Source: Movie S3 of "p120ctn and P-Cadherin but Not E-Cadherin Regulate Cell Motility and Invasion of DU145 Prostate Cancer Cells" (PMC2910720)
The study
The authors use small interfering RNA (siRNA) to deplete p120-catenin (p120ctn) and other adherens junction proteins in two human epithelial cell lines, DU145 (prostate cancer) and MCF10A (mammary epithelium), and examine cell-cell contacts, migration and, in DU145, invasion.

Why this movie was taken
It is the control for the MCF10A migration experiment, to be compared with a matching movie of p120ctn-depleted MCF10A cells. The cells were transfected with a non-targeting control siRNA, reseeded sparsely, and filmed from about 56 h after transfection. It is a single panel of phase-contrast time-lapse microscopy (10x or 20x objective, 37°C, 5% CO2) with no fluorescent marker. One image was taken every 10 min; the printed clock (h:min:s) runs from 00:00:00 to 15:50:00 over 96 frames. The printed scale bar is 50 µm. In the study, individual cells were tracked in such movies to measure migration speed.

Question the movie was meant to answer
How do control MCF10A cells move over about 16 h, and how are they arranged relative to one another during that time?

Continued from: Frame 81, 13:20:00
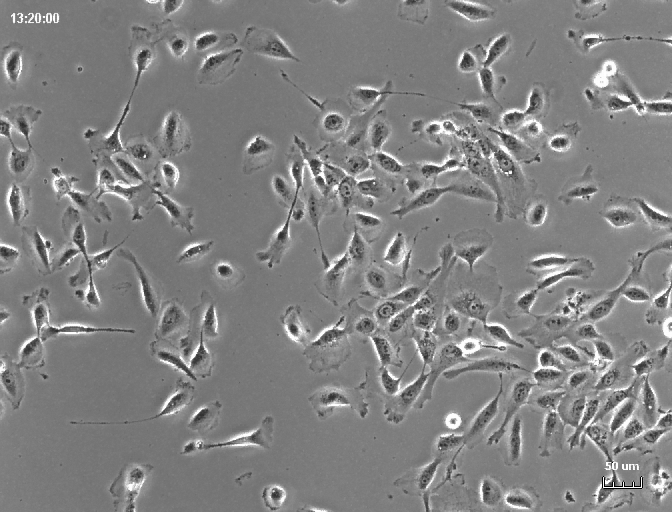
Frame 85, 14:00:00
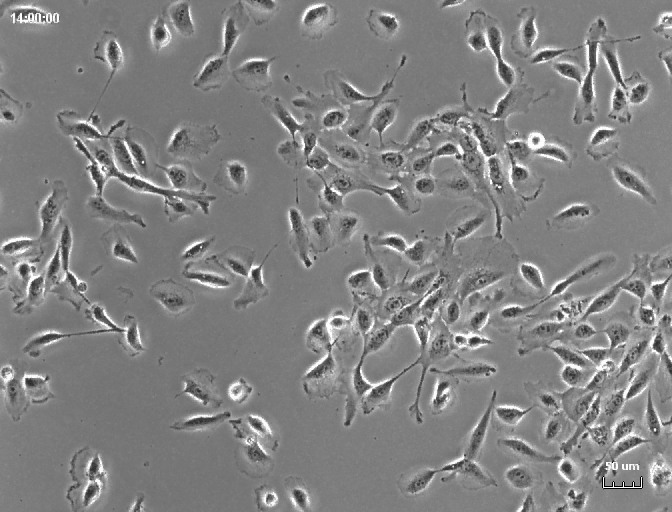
The MCF10A patch now hollows out instead of sealing. Around its hole, the bordering cells shrink to narrow bodies and drawn-out processes; the thread across the opening is gone by 13:50, yet the rim stays continuous at 14:00. Its smooth, concave edges fit actomyosin tension transmitted through contacts that hold here, though outward crawling by rim cells could also widen it.

The left-hand bridge of followers fails: they hang below the upper group, their leading processes shorten, and a gap reopens, so the link I described at 13:20 was brief. On the right, cells from both groups stretch to near contact. Another cell departs the upper group, meets a solitary neighbour and sheds its tether by 14:00, exchanging partners.

A cell at the patch's upper edge rounds by 13:30, divides by 13:50 and flattens against the patch; another inside divides by 13:40. The unresolved round cell below was probably mitotic too: it becomes two-lobed by 13:30, and two closely apposed bodies are spreading there by 14:00. On the far left, cells align into a continuous file.

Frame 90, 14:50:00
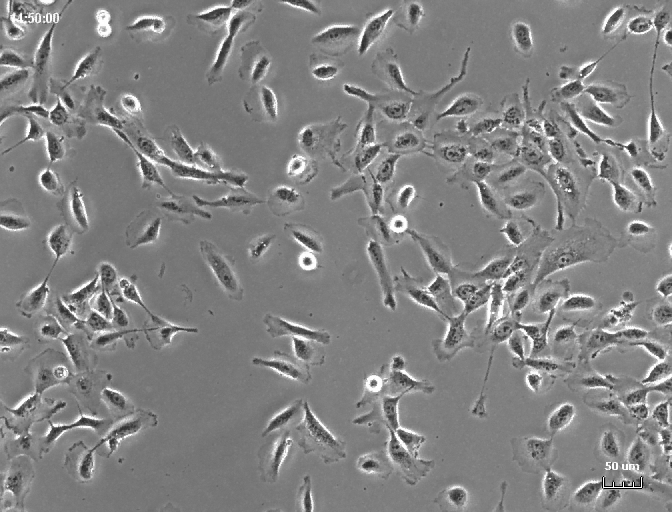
The rim of the MCF10A patch's hole breaks, turning the hole into an open bay. By 14:10 the lower rim cells hang from two taut processes; the right-hand one lets go by 14:20 and the left by 14:40. The rim I read as holding under tension at 14:00 therefore failed within minutes. Yet the freed cells stay in contact with one another, and a fan-shaped cell that also drops its thread to the patch joins them, so some partners leave together. At the former right rim, another cell body withdraws upward while its branched foot stays put, probably on substrate adhesions. The view shifts after 14:40, which is not migration.

Above, a stretched patch cell abuts a newly round cell below the upper group, nearly restoring that route.

Two round cells divide, by 14:10 beside the upper group and by 14:20 at the top; the latter's daughters remain spherical at 14:50, unusually slow to respread here. A cell that left the patch's left edge rounds by 14:30 and is unresolved.

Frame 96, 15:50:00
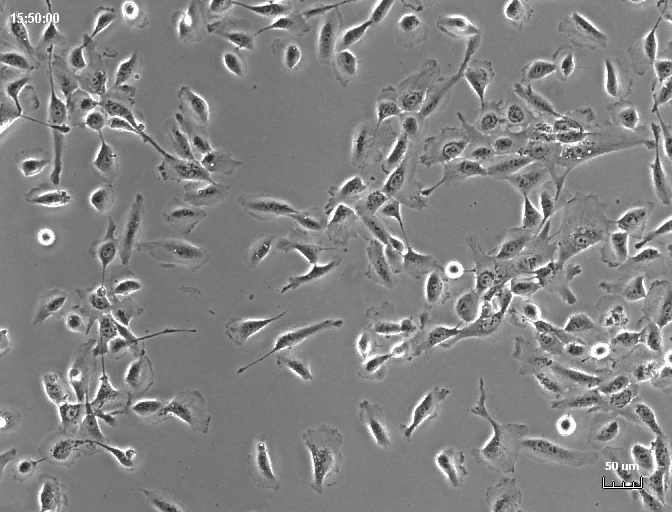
The MCF10A cells end the movie still exchanging partners. The contact nearly restored at 14:50 fails by 15:00, as the patch cell shortens and later rounds with threads to its neighbours. The round cell opposite divides by 15:00; its daughters flatten and elongate, and by 15:50 one sends a fan back toward the patch. On the right, elongated cells re-form a nearly continuous route around the open space.

The left file almost reaches the upper group by 15:20 but separates by 15:30, leaving a pair joined to the group. The cells freed from the patch mostly scatter by 15:30–15:50, so their shared departure was brief. A round cell among them divides by 15:20, and its progeny's cluster reaches the patch. Others divide by 15:10–15:30.

Over 16 h, these control cells therefore migrate singly and in loose groups, with contacts lasting minutes to hours, presumably balancing cadherin adhesion against traction. Testing p120ctn's contribution requires the depleted movie and tracked speeds.

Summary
MCF10A cells crawl by pushing out a lamella and pulling in the rear, while contacts link them to neighbours. Cadherin adhesion, with p120ctn presumably intact, probably resists that traction, but phase contrast shows neither molecules nor force. The cells began as singles, pairs, loose islands and files (0:00). Groups merged by 1:30, yet a bridge failed at about 2:00–2:10 and the giant cell crawled out after 3:00. Long tethers broke repeatedly, often with recoil, while new routes formed (by 4:30, 8:10 and 9:30). The central group and right-hand network fused into a patch by 10:20. Its links to the upper group then formed and failed repeatedly (11:20–15:00), and a hole within it opened into a bay by 14:40. Mitosis continued throughout: cells rounded, divided, usually respread within tens of minutes, and either migrated away or rejoined groups. Cells covered about 26% of the field in the first hour and about 45% in the last, still as a mixture of singles and loose groups; division contributed, though cells also crossed the field edges.

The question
Control MCF10A cells move actively, both alone and in loose, changing groups. Isolated motile cells that could be followed for at least an hour (34 tracks, corrected for the view jumps) moved at a median of about 70 µm/h between 10-min frames, part of which is shape change, and ended each hour a median of about 54 µm from where they began. Speeds inside groups were not measured. Followers and partners sometimes move together, but rarely for long. Cells stay near or touching neighbours in files, islands and networks (0:00, 8:40, 12:20, 15:50), with individual contacts lasting minutes to hours. In the matching p120ctn-depleted movie, isolated cells moved about as fast (median about 59 µm displacement per hour), but less of the cell area lay in multicellular clumps at equal coverage (about 70–75% against 82% here when cells covered 24–32% of the field). With one movie each and different starting densities, that difference is only suggestive. Phase contrast cannot show junction maturity.

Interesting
1. Neighbours often round and divide close together (5:00–5:30, 6:10–6:40, 12:30–12:50). In a hand list of 71 divisions, 16 pairs fell within 80 µm and 30 min of each other, about twice the number expected when the times are shuffled, and the excess was gone at longer intervals. They may be sisters that share cell-cycle timing, or respond to a local cue. The list is incomplete, so confidence is moderate. Backward lineage tracking and a FUCCI cell-cycle reporter would separate the two.

2. Some long tails resist without a neighbour: one tail about 150 µm long snapped by 12:00, leaving its terminal bulb in place. Substrate adhesion therefore probably holds some tethers, and only some breaks report cadherin failure. I am fairly confident for this tail, less so elsewhere. Imaging paxillin and E-cadherin, and partly blocking integrins, would separate the two.

3. A smooth-edged hole opened in the patch (11:40), widened (14:00) and lost its rim (14:20–14:40). This fits contractile tension exceeding contact strength, but outward crawling could also explain it. Confidence is moderate. Laser-cutting the rim, traction microscopy and acute myosin inhibition would distinguish them.

